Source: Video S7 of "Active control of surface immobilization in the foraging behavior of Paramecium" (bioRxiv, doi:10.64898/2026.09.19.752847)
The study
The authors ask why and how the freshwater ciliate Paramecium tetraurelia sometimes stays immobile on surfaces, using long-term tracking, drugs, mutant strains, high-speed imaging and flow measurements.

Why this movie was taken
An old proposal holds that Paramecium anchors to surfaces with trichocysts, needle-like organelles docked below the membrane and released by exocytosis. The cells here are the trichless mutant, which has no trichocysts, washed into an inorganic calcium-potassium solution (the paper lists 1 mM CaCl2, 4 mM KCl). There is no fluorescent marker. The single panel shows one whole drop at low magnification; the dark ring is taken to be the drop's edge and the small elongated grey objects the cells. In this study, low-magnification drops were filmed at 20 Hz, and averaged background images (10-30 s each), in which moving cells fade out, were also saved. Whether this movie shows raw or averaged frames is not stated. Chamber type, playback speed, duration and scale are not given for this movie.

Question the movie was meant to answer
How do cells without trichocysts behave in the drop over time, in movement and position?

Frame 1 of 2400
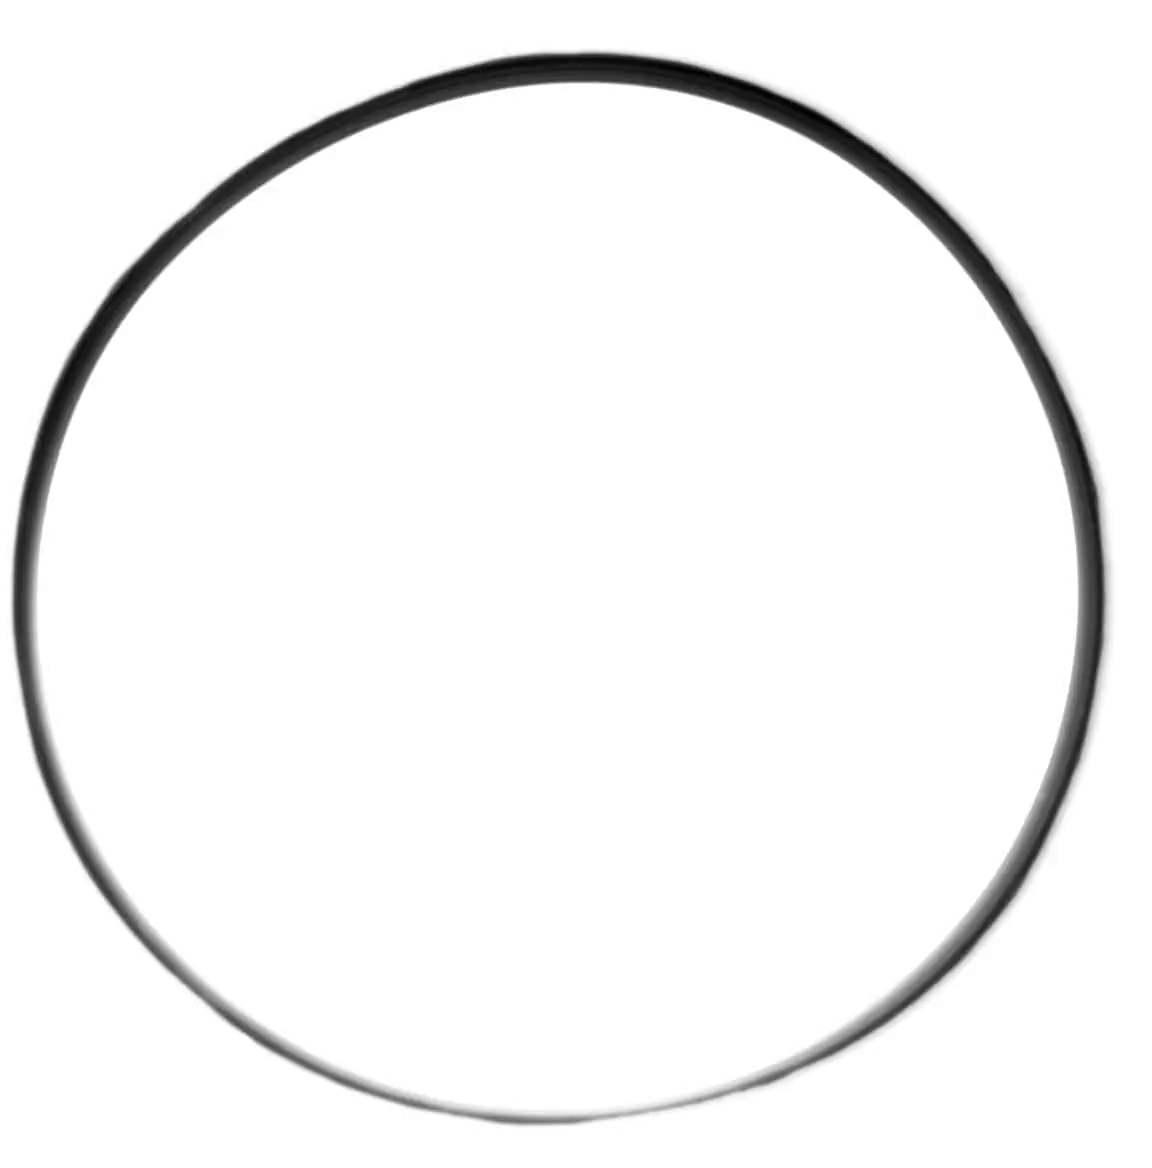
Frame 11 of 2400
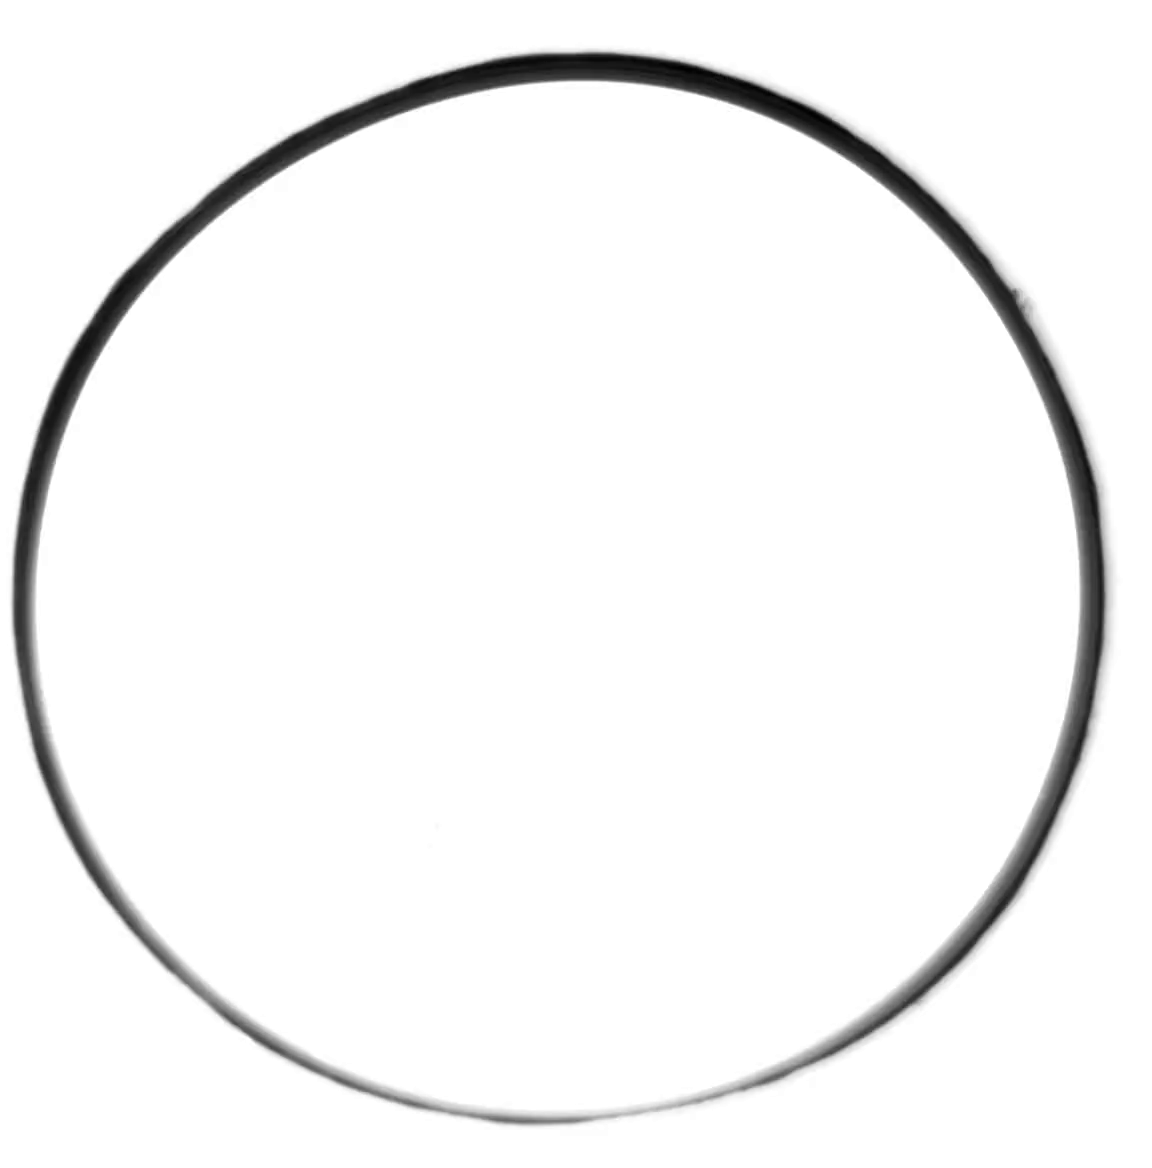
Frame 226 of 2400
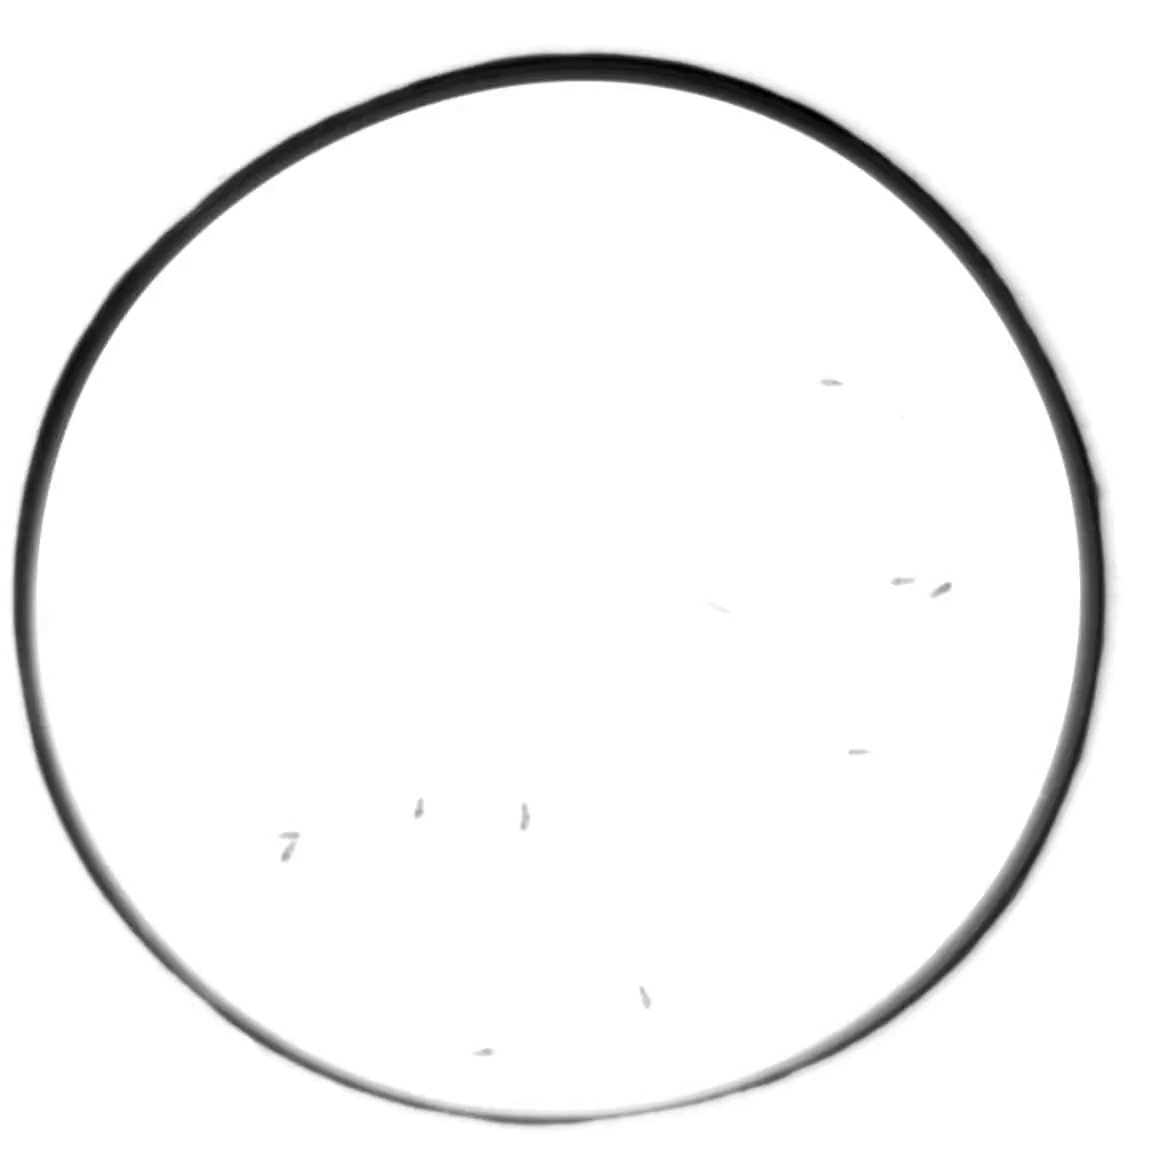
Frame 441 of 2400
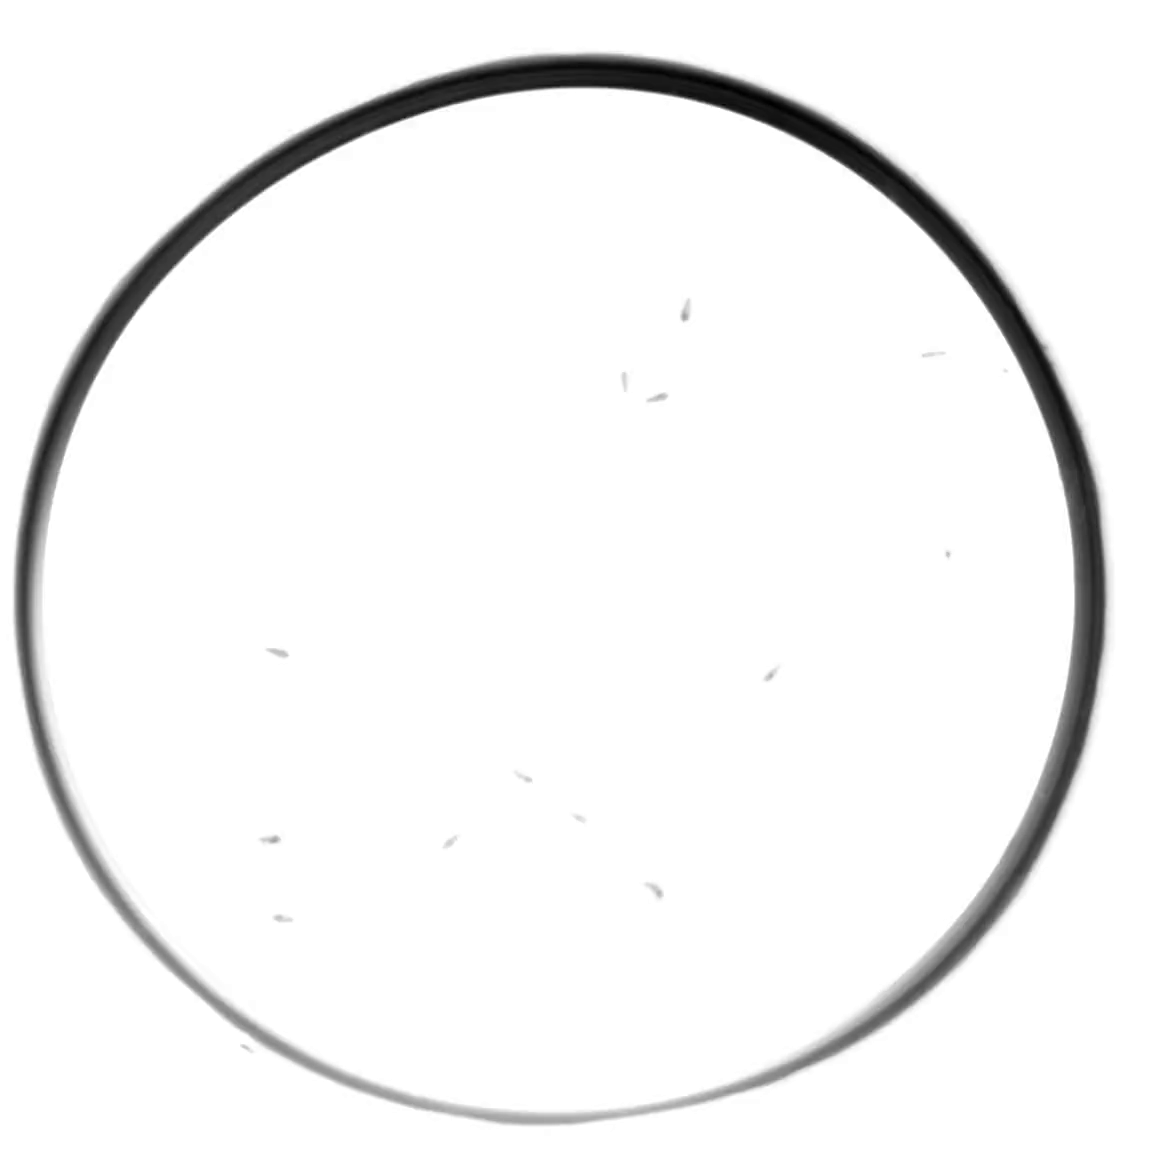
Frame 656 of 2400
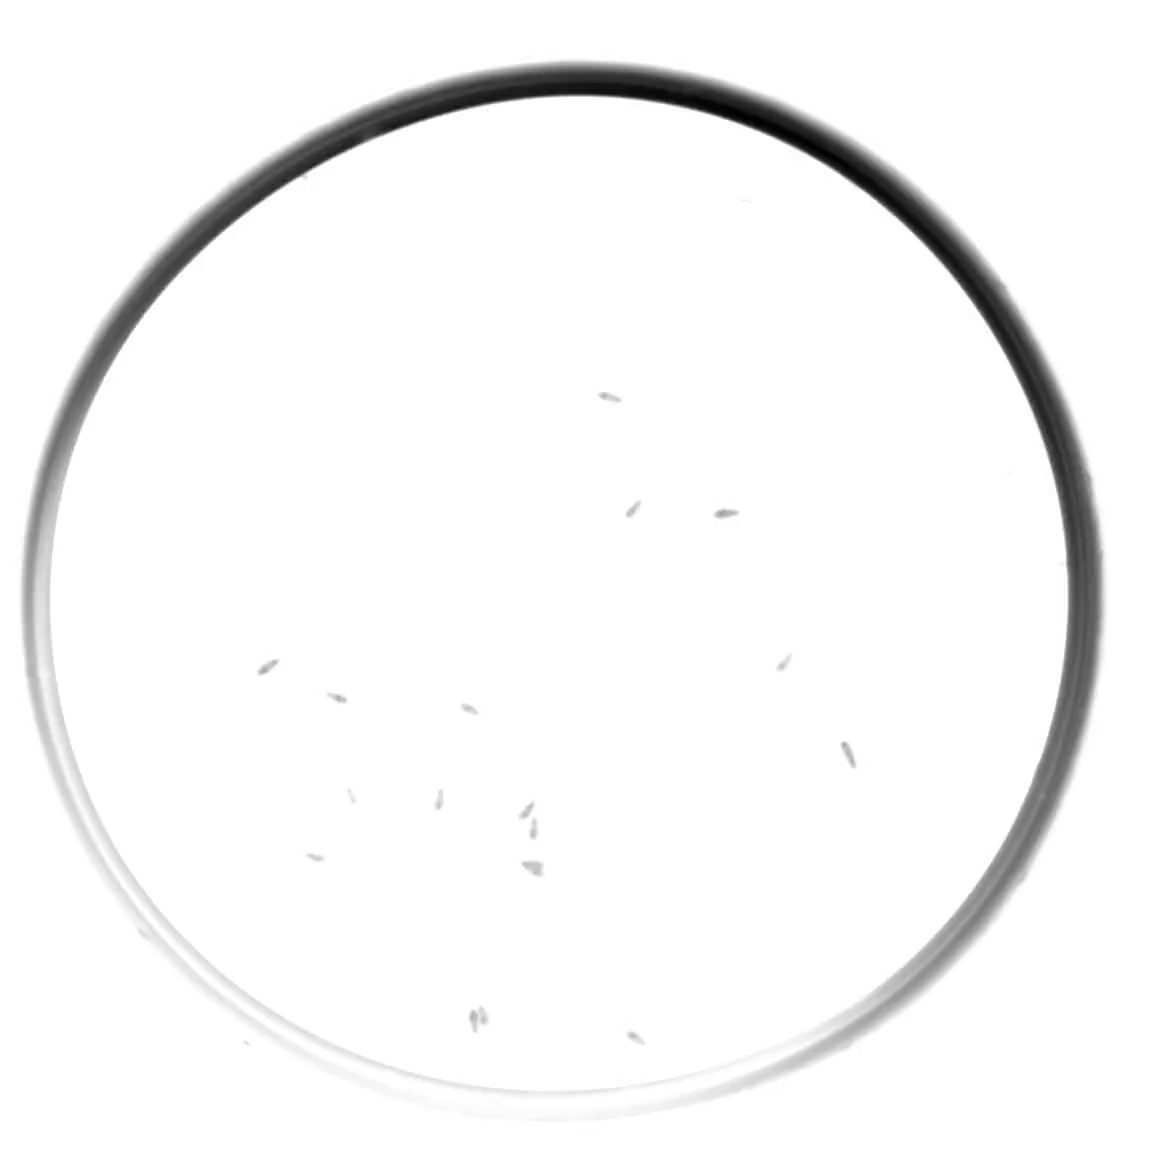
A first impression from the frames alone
Cells without trichocysts make prolonged but reversible stops. Seen: bodies stay within about a body length across many views, often change angle, then disappear while neighbours stay. Established: the trichless mutant has no trichocysts. Inference: trichocysts are not required for lasting immobility, and whatever holds the cells can be released cell by cell. The movie has no wild-type drop and does not resolve cilia, so it cannot exclude a normal contribution from trichocysts or tell ciliary grip from a cell pressed to the surface by its own beating.

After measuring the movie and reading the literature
Paramecium without trichocysts still makes temporary stops
In one drop of a Paramecium mutant reported to lack needle-like trichocysts, cells still park in place and later leave one at a time, which is what the source paper already states for this movie.

Three tests that would settle the cause could not be run: a discharge test of the stock, a matched normal drop, and raw frames of a cell leaving. What follows concerns one drop.

Saunders proposed that Paramecium fastens itself to surfaces with trichocysts. The first reader saw bodies of a trichocyst-less strain stay, turn and vanish one by one, and concluded that trichocysts are not needed for a lasting, reversible stop. The observation holds, with a narrower count for the vanishing.

The bodies measure about 23 x 10 px, the size of a Paramecium if the file keeps the paper's pixel. Position-linked runs of at least five kept frames number 560 and hold 81% of detections; shuffling the frames leaves 2.1%. Of 293 longer runs, 233 stay within one body length and 60 creep farther; 188 of 275 turn by more than 15 degrees. Only 12 of 293 are almost motionless, so dead cells or debris cannot be the bulk.

Not every run ending is a departure. Of 545 endings, 159 are followed by a new run within a body length, against 39-59 by chance, so about a fifth are short hops or broken links. Under a strict rule, with nothing within two body lengths afterwards, 251 remain, and in 239 of them at least three other bodies stayed. Cells therefore do leave individually, although endings are mildly clustered. Swimmers are almost absent, and bodies are often dim in only the first or last frame, as expected of averaged background images; departure is thus inferred.

Normal cells in Video S4 stop and turn over similarly (86% of detections in runs, 5.7% shuffled). In Video S5, dark body area is 529-959 px in the bacterized drop and 10-48 px in the filtered drop, so the signal falls where stopping should be absent. Both movies are in culture medium and are not matched controls.

That trichocysts are dispensable follows if the strain is truly trichless, for which the passages read give a citation. A minor role in normal cells, and the holding mechanism, remain untested here. The paper's ciliary account rests on other cells.

The finding is not new. The preprint says of this same movie that many trichless cells attached transiently, like normal cells, and that Paramecium does not anchor with trichocysts. None of the eight figures viewed plots trichless data. The one unreported hint, stopped bodies still numerous at the end unlike Fig. 3C, is weak because timing is unknown and the drop loses 29% of its area.

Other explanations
1. Debris or dead cells: at most 12 of 293 long runs are nearly motionless; the rest shift or turn. Under 3% as the explanation of the bulk.
2. Averaging or linking artefact: the shuffled null gives 2.1% against 81%. Under 3% for persistence. For release it matters: 159 of 545 endings have a new run within a body length, so the endings count overstates departures.
3. Slow creeping or sliding rather than fixed attachment: 60 of 293 long runs exceed one body length. About 20% as a contributor; it would not restore trichocyst anchoring.
4. Residual trichocysts in the stock: not testable here; the passages read give a citation, not a test. About 5%.
5. Inactive cells that sank: depth is not visible. Normal cells hold on to top and bottom surfaces (text; Fig. S1), but this was not shown for the mutant. About 5%.
6. Trichocysts help normal cells although dispensable: cannot be excluded without matched settling and release rates. About 15%.

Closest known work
Nearest: source preprint 10.64898/2026.09.19.752847 (opened): same movie, same observation, same conclusion. Left as new: only the counts for this drop, not the finding.
PMC6284593 (opened, passages): P. caudatum slides on surfaces with cilia stalled near the wall; same wall-and-cilia theme, but sliding rather than long stops, and no trichocyst mutant in the passages.
PMC12113882 (opened, passages): antibody-induced immobilisation of P. caudatum; different cause.
Saunders 1925, Kitamura and Iwatsuki were not opened, known only through the preprint. Searches showed no other paper on surface stops of trichocyst-less Paramecium; they cover only openly licensed titles and abstracts.

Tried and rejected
- All 545 run endings as releases: rejected; only 251 pass the strict vanishing test.
- A preferred turning direction: -6.5 +/- 2.7 degrees net per run, 53% negative; too weak, and the two surfaces are mixed.
- Fully independent release: 5-frame Fano factor 1.8, not corrected for changing cell number; neither independence nor synchrony is claimed.
- Longer stops than S4: 9.5 against 5.6 kept frames at every-4th sampling; frame interval, medium, scale and threshold differ.
- Shortening of stops with time: crowding and end truncation bias it.
- A central preference (28% of starts in the inner fifth, 10% in the outer): the rim hides outer bodies.

